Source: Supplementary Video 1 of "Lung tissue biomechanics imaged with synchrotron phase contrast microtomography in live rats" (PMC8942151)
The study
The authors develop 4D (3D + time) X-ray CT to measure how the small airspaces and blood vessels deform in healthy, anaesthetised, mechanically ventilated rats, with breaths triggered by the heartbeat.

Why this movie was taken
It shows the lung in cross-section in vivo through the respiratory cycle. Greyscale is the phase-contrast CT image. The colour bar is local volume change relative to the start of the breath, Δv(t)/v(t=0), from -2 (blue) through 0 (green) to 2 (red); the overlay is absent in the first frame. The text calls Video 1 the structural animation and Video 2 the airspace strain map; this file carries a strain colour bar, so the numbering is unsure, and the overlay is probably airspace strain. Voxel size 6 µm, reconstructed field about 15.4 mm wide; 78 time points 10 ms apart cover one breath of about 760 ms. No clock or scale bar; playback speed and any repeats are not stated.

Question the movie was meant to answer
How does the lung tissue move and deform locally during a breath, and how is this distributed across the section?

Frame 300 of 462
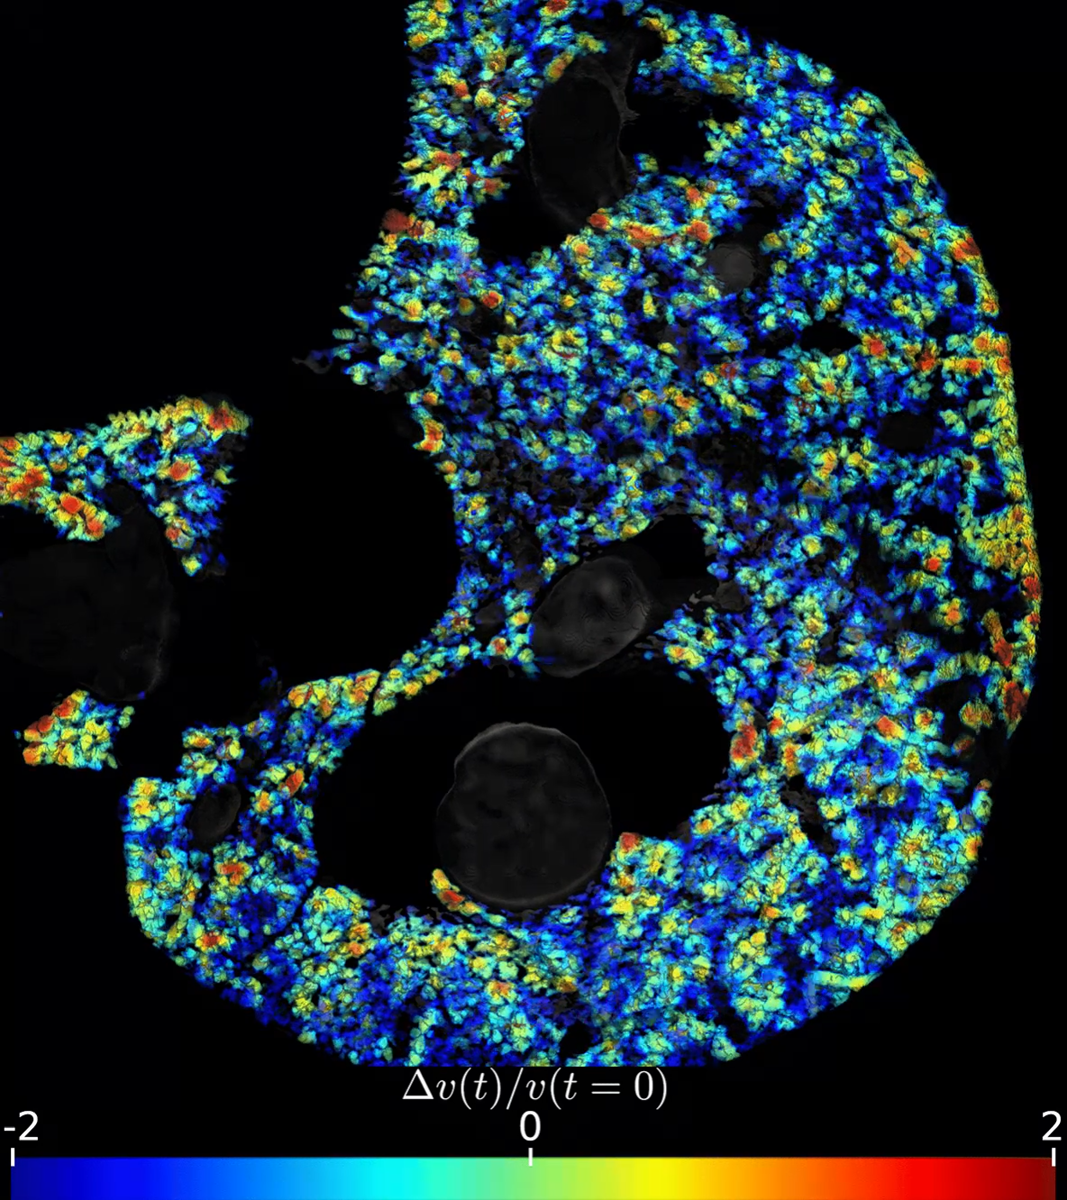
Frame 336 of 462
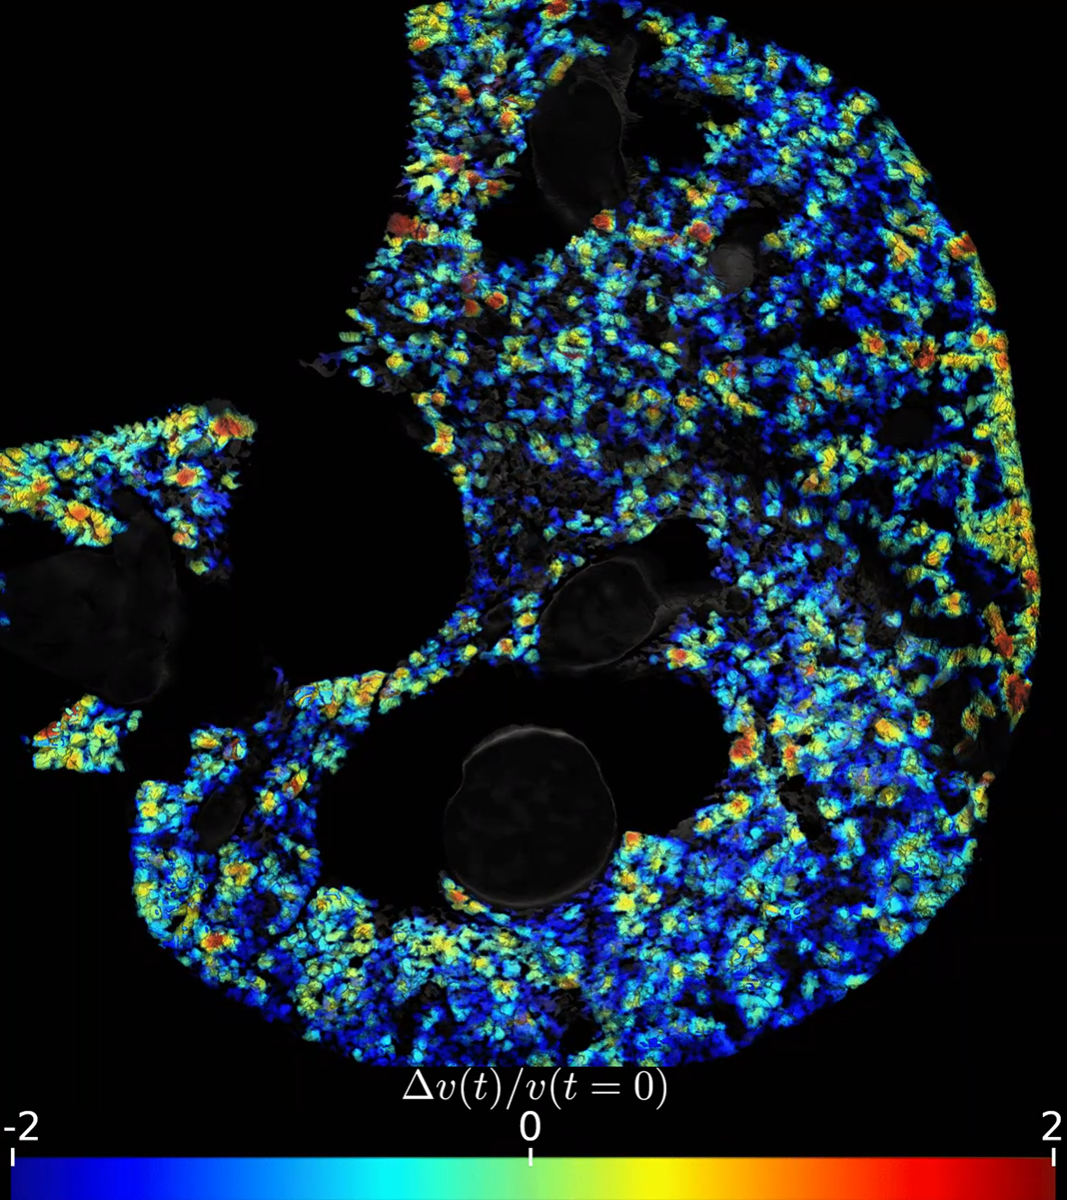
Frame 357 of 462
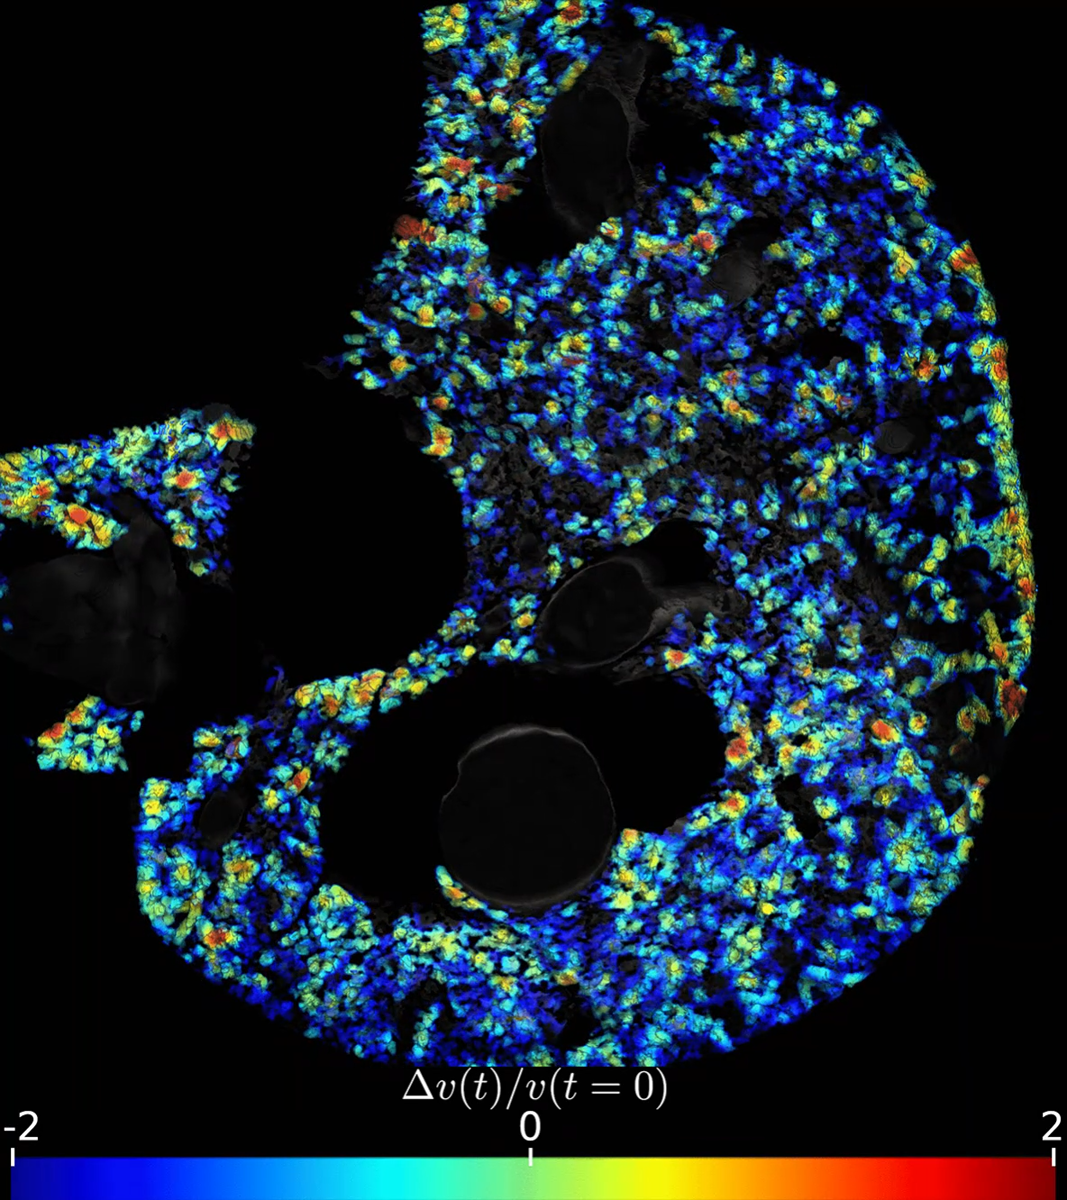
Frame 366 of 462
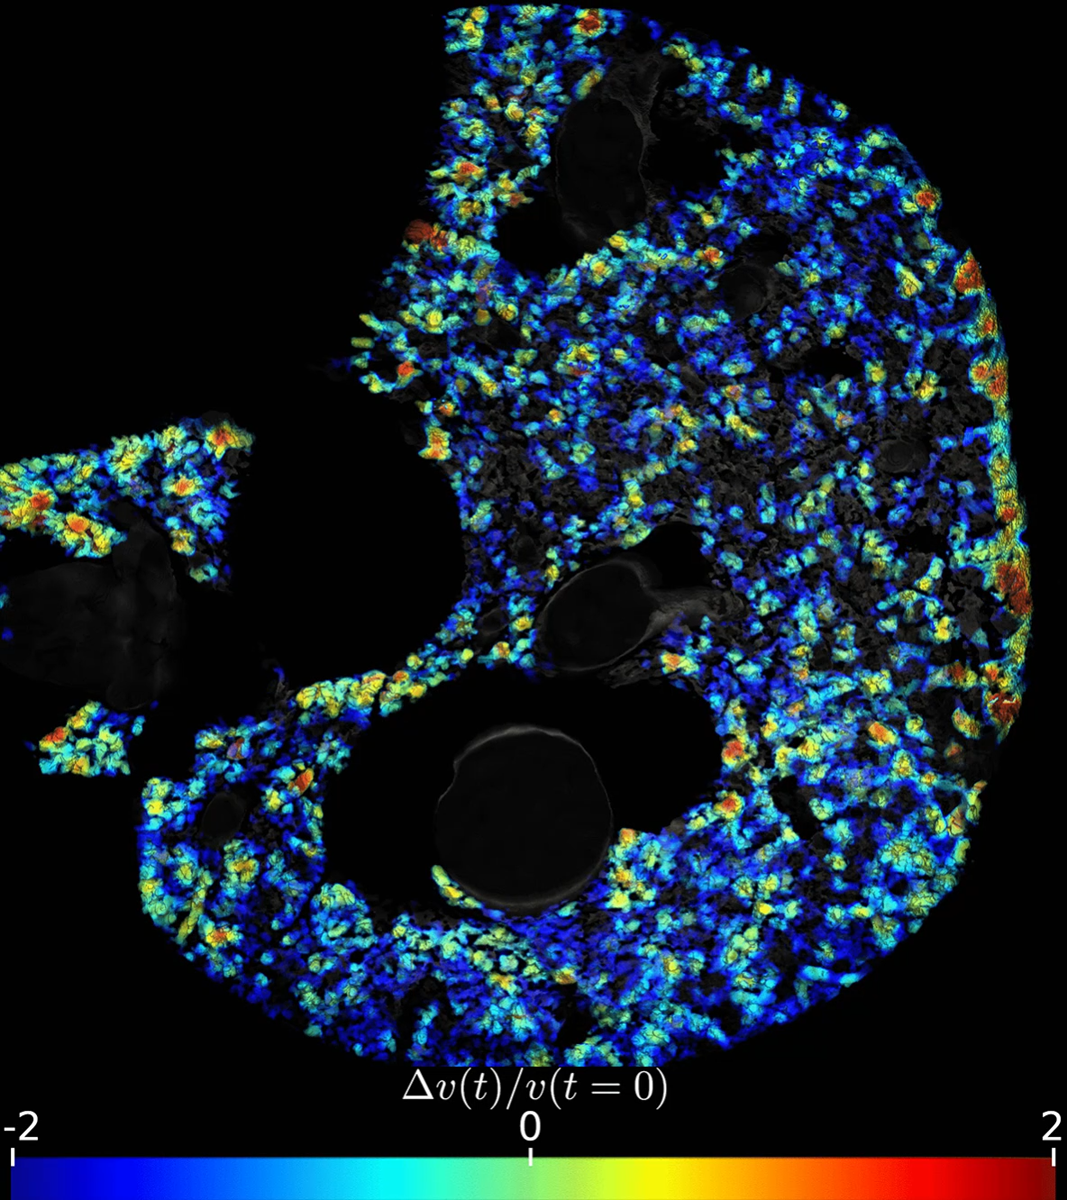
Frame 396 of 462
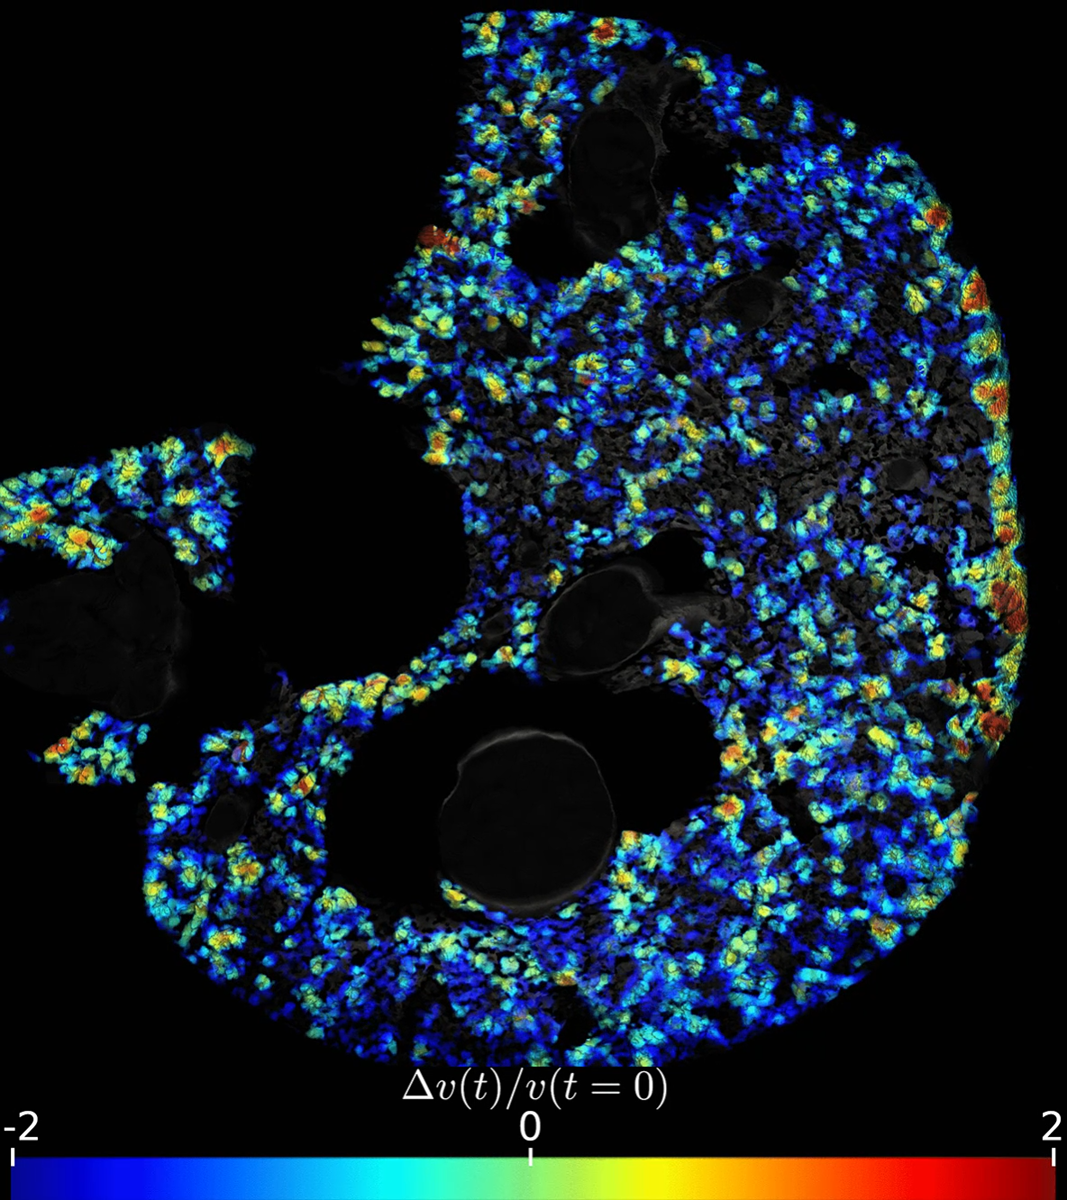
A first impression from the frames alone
The last part of exhalation may be driven by the refilling heart. Mapped strain keeps falling and airspaces keep leaving the map from frame 336 to 396. In the matching greyscale scan the rib cage is already nearly at rest, while the heart's profile grows from about 70% to 99% of its start. Inference: inside a chest wall that has stopped moving, the filling heart takes back space and pushes gas out, adding a cardiogenic tail to passive recoil. The diaphragm is outside the section and could also explain the tail. The first refilling (frames 127-196) produced no net strain loss, presumably because the ventilator was still inflating the lung.

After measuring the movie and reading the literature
No sign the heart drives final exhalation
In one ventilated rat the lung was still slowly deflating while the heart refilled, but the average loss across the one imaged section follows a smooth decay with no detectable extra push from the heart.

When a ventilated lung empties, the heart beside it is also changing size. The first reader saw strain still falling late in the breath, with ribs at rest and the heart swelling, and proposed that the heart squeezes out the last gas.

The deciding test, shifting the heartbeat against the breath, cannot be made here: the movies show one rat, one section and one averaged breath locked to the heartbeat. The cause is therefore untested.

The coincidence is real. Between frames 336 and 396 the heart section grows from 78% to 99% of its starting area and the rib hardly moves, while the section-wide strain index falls from 47% to 34% of peak, a fifth of all the loss in exhalation. The fall is not strongest in the central mesh.

If the heart drove this tail, emptying should quicken as it refills and nearby tissue should lose most. Across the section, emptying is fastest while the heart contracts, then slows. One exponential with a time constant of about 107 ms fits to within 0.4% of peak. A heart term adds 0.4 +/- 0.8% of peak, although planted effects of 5% are recovered. Loss in 345 tracked patches is unrelated to distance from the heart. This is the pattern expected of passive recoil.

Single patches are less tidy. Of 344 fitted, 89 lose strain in a heart-like way and 116 do the opposite, so the zero could be a sum of opposites. Three of four circles in the paper's Fig. 3C drop at the refill, and my tracked version of one drops from 63% to 33% of its peak. In-plane area shrinks in four of five distance bands during both refills.

Against a local squeeze, the patch effects show no distance pattern, the nearest band is split 8 to 10, the circle nearest the heart has the opposite sign, and patches do not behave alike at the two refills. Strain rises more near the heart during the first refill, and Fig. 3C has a similar fall when the heart section is steady. Stepwise image matching may also err in fast motion.

The display hides strain below the starting volume, as the bar's -2 is impossible and Fig. 2C uses 0 to 0.5. Vessels and airways re-enter the plane at the refill, so heart and diaphragm cannot be told apart. The supplementary flow and ECG traces could not be opened.

Local, heart-driven gas movement is already known in mice. What remains is a null result for one section of one rat.

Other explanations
1. Heart filling drives the section-wide tail (first reader): about 7%. For: overlap in time, still rib. Against: heart term zero within error, no quickening, no dependence on distance.
2. Local heart compression on top of recoil: about 30%. For: drops in 3 of 4 circles of Fig. 3C at this refill, and small dips in the same three at the first; in-plane shrinkage beyond 1.2 mm in both refills; tissue within 1.2 mm shifts about 400 um, against 103 um at 7-12 mm. Against: only 89 of 344 patches, with 116 opposite; fitted effect unrelated to distance (rho -0.09, p=0.11); in the band nearest the heart 8 patches for and 10 opposite of 36; a slope change at the first refill is inversely related to the effect at the second (rho -0.24); tracked orange and green circles lie 6.6-6.7 mm from the heart and the tracked blue circle, nearest, fits the opposite sign. Strain over steps 20-25 rises more near the heart. Similar falls in Fig. 3C come at t/T 0.40-0.46, when the heart section is flat.
3. Diaphragm or other out-of-section motion as a contributor: about 40%, untested. Branches and vessels re-enter the plane between frames 345 and 357, which heart motion could also cause.
4. Stepwise registration error or decoding noise behind the local drops: about 40%, untested. For: registrations are accumulated, patch effects have both signs. Against: Fig. 3C curves end close to zero.
Rivals 2-4 may coexist with recoil.

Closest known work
Nearest: PMC5862895 (Dubsky 2018, opened). In ventilated mice the beating heart displaces and expands lung, in places next to it as much as ventilation does; effects are local, small in total lung volume, and much of the flow passes between regions. Same: heart volume change moves lung gas, mapped by synchrotron CT. Differs: mouse, cardiac and ventilatory motion separated, nothing found on the end of exhalation. Left as new here: only a null result for a section-wide effect in one rat.
PMC7895928 (opened): heart-triggered breaths in rabbit; the heart is a source of motion to control.
PMC11434049 (opened): images the apex to avoid heart motion.
PMC13156363 (opened): review reprinting the source figure; passages found add no claim on this.
PMC3066870 (abstract only): passive expiration under ventilation decays exponentially.

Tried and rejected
Fixed circles near the heart: heart and bronchus slide through them, giving false rises at refill. Local greyscale density as a gas measure: same reason, and display contrast is unknown. In-plane area change: agrees in sign with compression in 4 of 5 bands, but through-plane motion is uncorrected, so it is reported but not relied on; tracking closes with a median error of 5.6 px, 18.6 px at the 90th percentile. Correlation of rates: sign depends on the window (-0.32 over steps 53-71, +0.69 over 44-71). Patch-level heart fits: run after the first draft; both signs, no distance pattern.

